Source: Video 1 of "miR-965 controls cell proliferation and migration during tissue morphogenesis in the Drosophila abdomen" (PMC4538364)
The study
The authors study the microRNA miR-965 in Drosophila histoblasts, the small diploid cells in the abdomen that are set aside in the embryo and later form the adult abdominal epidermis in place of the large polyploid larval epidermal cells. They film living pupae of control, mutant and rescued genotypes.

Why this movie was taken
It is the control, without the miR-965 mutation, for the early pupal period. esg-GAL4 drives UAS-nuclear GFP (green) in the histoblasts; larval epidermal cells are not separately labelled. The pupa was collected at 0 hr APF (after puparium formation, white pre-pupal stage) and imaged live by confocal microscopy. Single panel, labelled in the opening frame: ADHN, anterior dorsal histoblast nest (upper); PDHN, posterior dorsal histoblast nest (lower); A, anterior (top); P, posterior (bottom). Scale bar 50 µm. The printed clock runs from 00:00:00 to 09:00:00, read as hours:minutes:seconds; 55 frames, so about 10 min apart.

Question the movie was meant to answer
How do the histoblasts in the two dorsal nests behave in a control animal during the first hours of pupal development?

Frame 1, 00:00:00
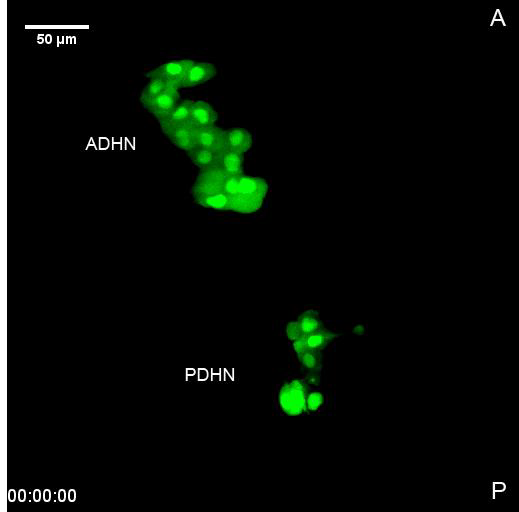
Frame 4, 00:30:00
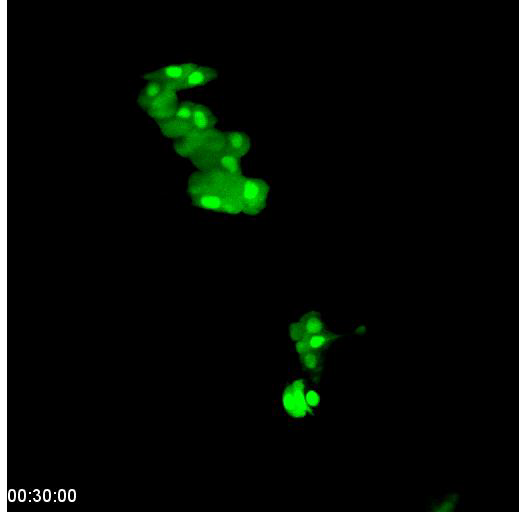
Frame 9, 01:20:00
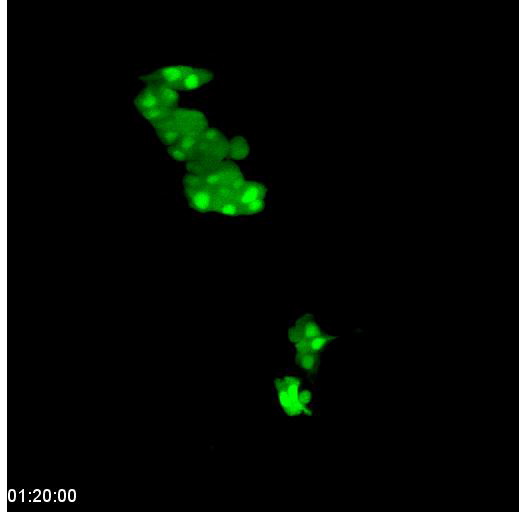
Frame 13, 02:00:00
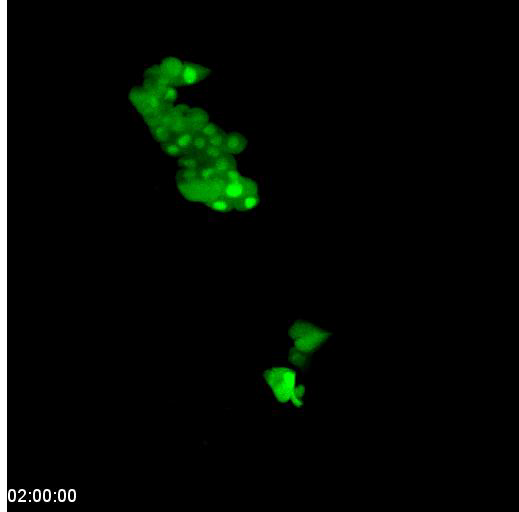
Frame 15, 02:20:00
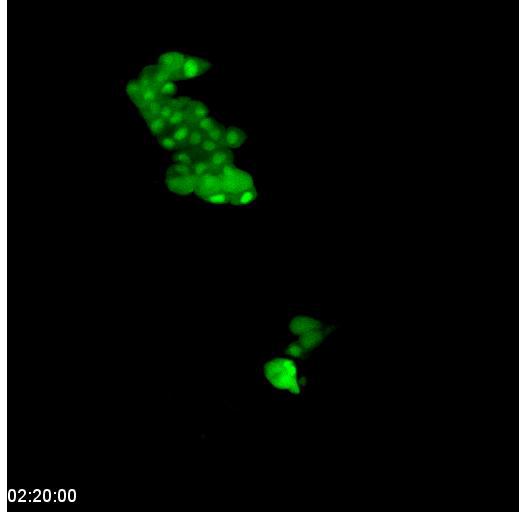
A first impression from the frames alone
Cells with the strongest esg-driven GFP before dividing tend to leave G2 late. Seen: at 00:00 the brightest interphase nuclei are the tip pair, a few posterior-margin cells and the posterior-nest cluster. Dim mid-nest cells disperse from 00:10, whereas the tip pair waits until 01:40 and 03:00, bright posterior nuclei until about 01:40 and 02:10, and the bright cluster's second division (05:30-06:20) follows the dim group's first second-round entry (05:00). Because the brightness difference exists before any filmed division, dilution during the movie cannot create it. Established: escargot acts in maintaining diploid imaginal cells, so driver activity could relate to cell-cycle state. Inference: high escargot may mark cells with a deeper or longer G2 hold, or long arrest may simply accumulate more GFP. Counterexample: the bright diffuse area at the posterior margin was probably already in mitosis at the start.

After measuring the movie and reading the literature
Brighter histoblasts do not reliably divide later
In one control fly pupa the brighter GFP-marked abdominal precursor cells tended to divide a little later than dim ones, but there are clear exceptions, the trend did not appear in the one comparable rescue animal, and neither brightness nor position in the nest gives a rule.

Histoblasts spend larval life held in G2 and are released by ecdysone and string at pupariation. When a cell enters mitosis here, nuclear GFP floods the cytoplasm, so loss of a bright nucleus dates its division. The first reader proposed that cells with the strongest escargot-driven GFP leave G2 last.

The evidence against comes first. The only comparable second animal, the rescue, gives rho -0.34 over 11 nuclei scored by eye. In the control itself the two highest-scoring nuclei disperse by frame 4, and a dim one waits until frame 10. No movie measures or changes escargot alone, so the proposed cause is untested.

The reader's examples are nevertheless there. The tip pair disperses at 01:40 and 03:00 and two bright posterior nuclei at 01:40 and 02:10, while 7 of 7 mid-nest nuclei are dispersed by 00:50. Over 16 interphase nuclei brightness and entry time correlate at 0.46, and other intensity measures give 0.26 to 0.63. Many bright nuclei are clipped, so their ranks are uncertain.

I first favoured position as the explanation, and further tests weakened it. With distance from the nest centre held constant, brightness is left with 0.05, but with depth from the edge held constant it is left with 0.75. Two posterior areas had already dispersed at frame 1; adding them lowers the distance correlation from 0.79 to 0.46. In the rescue, distance does not predict entry (0.08). So neither brightness nor position is shown to order divisions beyond this nest.

The second division adds no support. Tip cells take about 170-200 minutes between divisions and mid-nest cells about 190-210, so late cells stay late because they started late. In the posterior nest the 'dim' group contains bright nuclei and enters its second division both before and after the bright cluster. In the miR-965 overexpression movie some bright cells are late, but the driver there also makes the microRNA, which lowers string.

The most economical account is ordinary staggered division, with a weak trend in one nest. The source paper calls these divisions synchronous and shows no brightness-timing analysis in the passages and figures I opened. Ninov and colleagues already call them metasynchronous. With one control and one rescue nest scored, a weak real effect cannot be ruled out, but no finding about escargot and G2 exit is established.

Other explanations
1. Regional release, mid-nest first and margins last, with margins also brighter: about 14%. For: distance-time 0.79 in 16 interphase nuclei. Against: falls to 0.46 with the two already-dispersed areas (0.06 to 0.60 as the centre moves), 0.08 in the rescue.
2. Projection, thickness or depth makes late cells look brighter, unrelated to driver: about 8%. For: clipped single-view images, no reference marker; the 9-px sum weakens the trend. Against: tip nuclei stand out strongly from their own cytoplasm. Untestable here without z data.
3. Cells held longer accumulate more GFP: about 4%. For: positive trend in this nest. Against: a 1-3 h delay is small after larval-long arrest (inference); a10, p22; rescue.
4. High escargot deepens or prolongs G2: about 4%. For: positive trend in this nest, 0.75 with edge depth held constant. Against: a10, p22; equal or shorter tip cycles; rescue. GAL4-driven GFP does not measure Esg protein, and no movie changes esg. Video 12 does not test it.

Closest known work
Nearest opened: PMC2672598 (Ninov 2009; passages). Same: early divisions of the same cells are metasynchronous, about 2.5 h, released from G2 by ecdysone and string, with an Esg-Gal4 driver used. Differs: no GFP brightness against entry in the passages read. Nothing established is left as new; the brightness trend did not repeat.
PMC8967408 (Curr Biol 2022; passages opened): cleavage cycle about 2.7 h; no obvious spatial pattern of cell-cycle time in the later expansion phase. Differs: later stage for the spatial test, no brightness test in passages read.
PMC6389326 (not opened, abstract): JNK extends G2 dose-dependently through string in discs; different tissue and regulator.
PMC5953539 (not opened, abstract): Chk1-held G2 in tracheoblasts; different tissue.
Searches on escargot returned no paper on graded escargot and histoblast G2 exit. The classical escargot-diploidy role is background knowledge, not checked here.

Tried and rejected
My earlier preferred reading, that position in the nest explains the trend, was tested with other centres, edge depth, already-dispersed areas and the rescue and withdrawn as a general account. An edge link to miR-965 was dropped: the sensor image is from 21 h APF, after this movie. The automated tracker in a check hopped between nuclei and found entries for only 7 main and 4 rescue cells (rho 0.29 and -0.40), so it was not used. Main entry frames come from contrast drops in a check checked by eye against; rescue entries were read by eye; neither was blinded. m16 and m20 are close and may be one nucleus; the 15-nucleus recount keeps one. The saturated posterior-nest cluster could not be resolved at frame 1. Needed but impossible here: more control pupae, unclipped z-sums, an Esg reporter, esg manipulation.

